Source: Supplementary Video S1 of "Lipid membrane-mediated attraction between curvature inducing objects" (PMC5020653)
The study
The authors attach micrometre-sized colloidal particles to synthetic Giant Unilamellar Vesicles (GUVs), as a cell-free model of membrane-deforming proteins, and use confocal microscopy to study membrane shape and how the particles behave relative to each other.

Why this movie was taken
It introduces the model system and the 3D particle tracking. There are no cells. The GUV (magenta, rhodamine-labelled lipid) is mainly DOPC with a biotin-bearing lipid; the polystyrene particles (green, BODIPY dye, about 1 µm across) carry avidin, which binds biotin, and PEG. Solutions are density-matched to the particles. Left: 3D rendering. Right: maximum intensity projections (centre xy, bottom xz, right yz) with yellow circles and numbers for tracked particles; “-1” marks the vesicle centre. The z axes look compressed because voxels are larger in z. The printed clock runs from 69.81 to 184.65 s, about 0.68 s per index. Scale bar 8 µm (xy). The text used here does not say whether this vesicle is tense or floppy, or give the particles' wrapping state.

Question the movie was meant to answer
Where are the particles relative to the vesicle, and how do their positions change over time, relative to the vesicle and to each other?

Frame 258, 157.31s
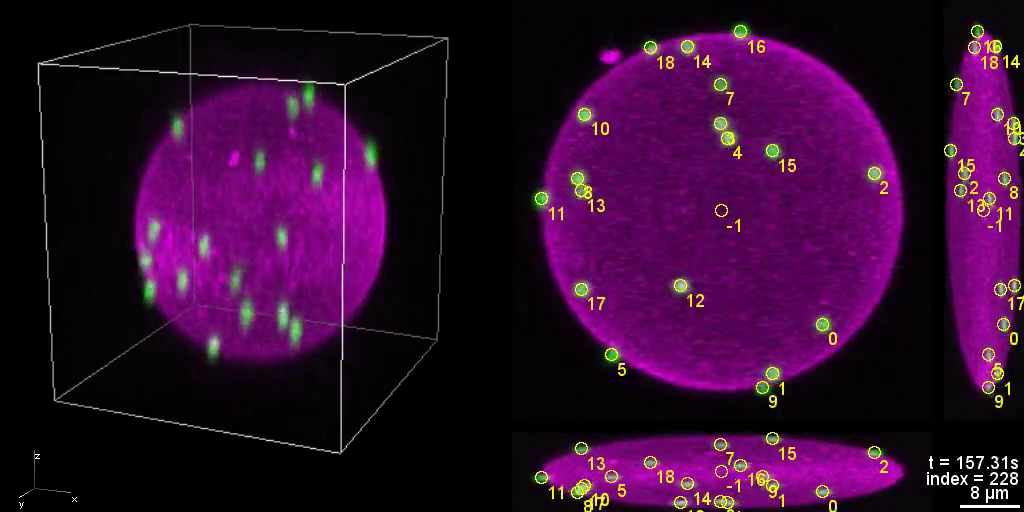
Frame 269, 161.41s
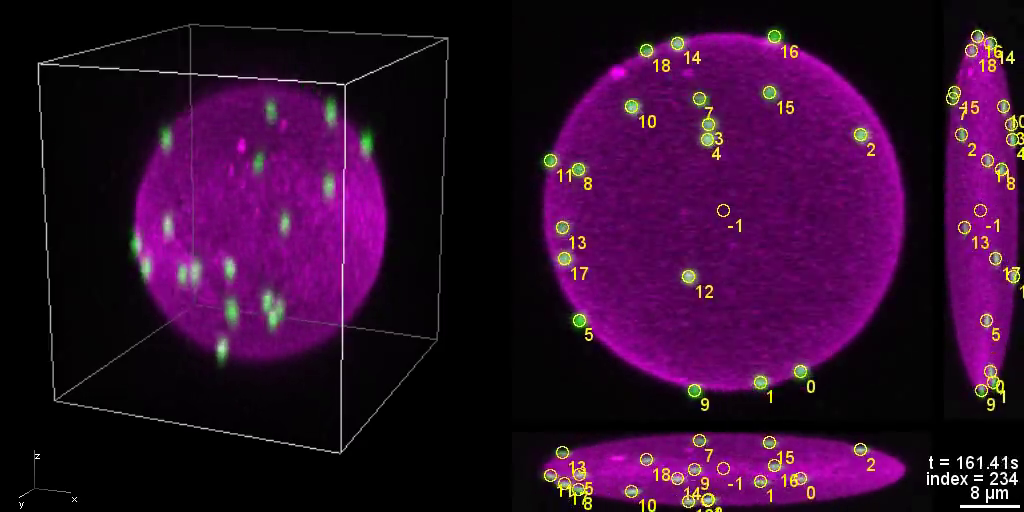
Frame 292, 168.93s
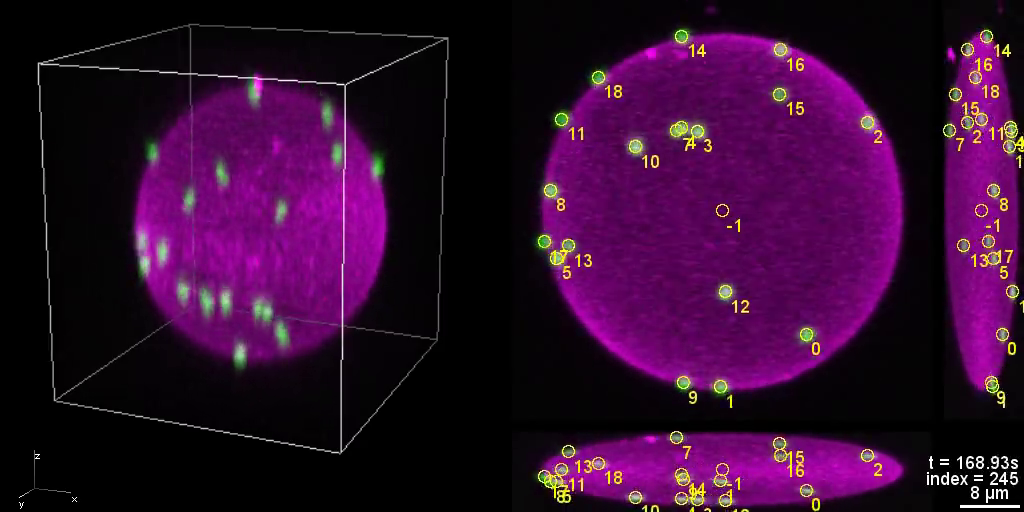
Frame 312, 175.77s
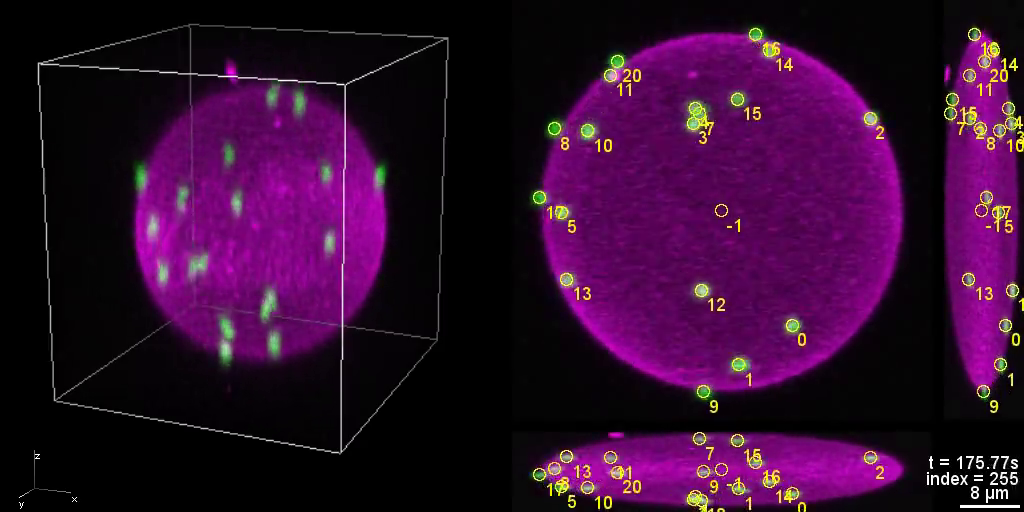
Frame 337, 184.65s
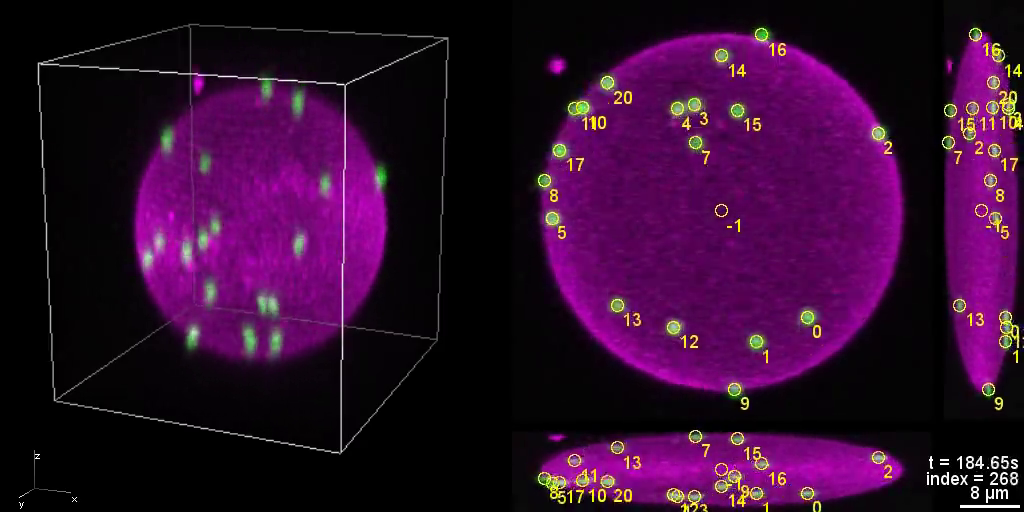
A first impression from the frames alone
Unpaired beads approach as close as, perhaps closer than, the bound pair and still separate. Seen: 11 and 18 sit about 2.3-3 µm apart near 170-172 s, become hard to separate so that label 18 is lost, and label 20 appears beside 11. They are about 10 µm apart in 3D about 2 s later. Both protrude from the outline with no visible lipid coat. Inference: adhesion and proximity alone do not bind beads. If 11 and 18 really came closer than the steady 3/4 spacing, that spacing is not simple bead-bead contact, and 3/4 would need a preferred distance set by deformed membrane or by something between them. Different wrapping states could divide binding from non-binding beads.

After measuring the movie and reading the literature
Two beads meet and part, as expected
In one encounter, two beads on a lipid vesicle came about as close as a lasting pair for a single time point and drifted apart; they seemed to merge later only because one lay above the other in a flattened view, and the paper already reports that unwrapped beads do not attract.

The tests that would settle this, refitting the raw stack and scoring each bead's wrapping, cannot be run on the rendered movie. What follows rests on one encounter, fitted in compressed, annotated projections.

Beads 11 and 18 meet and part, but they are not closest when the label vanishes. By the printed bar, their fitted 3D distance falls from 2.74 to 2.25 µm at frame 298, then rises through 3.2, 4.0 and 4.0 to 6.8 µm at 306 and 8.9 µm at 308. Label 18 is missing at frames 301-304. There the beads overlap in xy, 1.2-1.5 µm apart, but differ by about 3.7 µm in fitted height. The 3D rendering shows two separate beads, one above the other. Its offset is smaller, about 2.7-3.1 µm, yet still puts them farther apart than at 298. Bead counts agree before and after, so 20 is very probably 18 renamed.

Pair 3/4 was found in 164 of 168 time points, median spacing 2.31 µm, with 5-95% from 2.07 to 2.45 µm; a few unverified outliers run from 1.24 to 3.42 µm. At one of 168 time points, 11 and 18 are as close as this pair within error. 'Perhaps closer' is not supported.

The inference that adhesion plus proximity does not bind beads is consistent with this one event and is the paper's own conclusion: non-wrapped beads do not interact, wrapped ones attract (Fig. 3d,e). In Video S3 beads come within 2 µm and part repeatedly, though identities were not tracked and projection overlap contributes. The wrapping of 11 and 18 is inferred only from their place outside the rim.

The inference that 3/4 sit too far apart for contact probably rests on a wrong scale bar. Beads appear 1.70 µm wide here and 0.85 µm in both other movies, and apparent diffusion is 1.0 µm²/s, more than a free bead should show (expectation from established knowledge). A twofold error would put 3/4 at about 1.16 µm, near contact. Against certainty: the pixel-doubling test was inconclusive, rotation or resolution could contribute, and the erratum was unavailable. At that spacing 3/4 could be lipid-bridged, a synthesis dimer, or a wrapped pair; a slight inward position mildly favours wrapping. The movie cannot decide.

In sum, this is probably an ordinary encounter between non-attracting beads, with an apparent merger made by projection. Its practical value is a caution: check Video S1 distances against bead size.

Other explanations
For 3/4:
1. Near-contact pair, lipid-bridged or a synthesis dimer, about 55%. For: found in 164 of 168 indices with narrow spacing; a probable twofold bar error gives about 1.16 µm; the paper reports both kinds. Against: no bridging fragment resolved; GUVs were filtered; the pair's radial position is slightly inward.
2. Wrapped pair held by membrane curvature, about 35%. For: corrected spacing is near the Fig. 3e minimum (about 1.3-1.5 µm, read by eye); median radius 23.8 against 24.0-24.7 µm in the two nearest latitude bins, one of which includes 3/4. Against: a reversible 3.3 kT well should allow wider excursions; the inward shift is smaller than full wrapping predicts.
3. A true 2.3 µm preferred distance, about 5%. For: the printed bar taken literally. Against: bead size and diffusion.
For 11/18:
4. Label 20 is a newly arrived bead, below 5%: counts match and a second blob stays visible.
5. 11 and 18 weakly attract but escaped: not excluded by one encounter, about 10%.

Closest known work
PMC5020653 (source, opened) is nearest: same system, non-wrapped beads shown not to interact, wrapped ones attract, irreversible pairs explained by lipid bridges. Left over: only the description of this one encounter and the possible scale-bar error, neither a new biological result.
PMC11363220 (opened, passages): non-attached, membrane-deforming spheres attract from 4-5 µm and do not separate spontaneously once in touch. Same: membrane-mediated pairing. Differs: beads confined under the vesicle and deforming it.
PMC10214445, PMC9933614 (search listing only, not opened): dumbbell wrapping; non-spherical elastic particles.

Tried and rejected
Xy-only fits suggested 1.28-1.55 µm at label loss; rejected because z differs. A pixel-doubling test to explain the scale bar was inconclusive: S3 shows the same even/odd pattern, probably chroma subsampling. Apparent diffusion in S1 may include vesicle rotation and linking errors, and wide S1 bead images could partly reflect lower resolution, so the scale error is probable, not proven. Automatic lists of other close pairs were contaminated by number glyphs and by 3/4 itself, so no other S1 encounter is claimed. Fig. 1a does not fix the S1 scale. Magenta/green mixing in a maximum projection cannot score wrapping. Raw-stack refitting, the reader's proposed test, is impossible here; the fits used the compressed, annotated movie. Two scripts failed and were rerun.

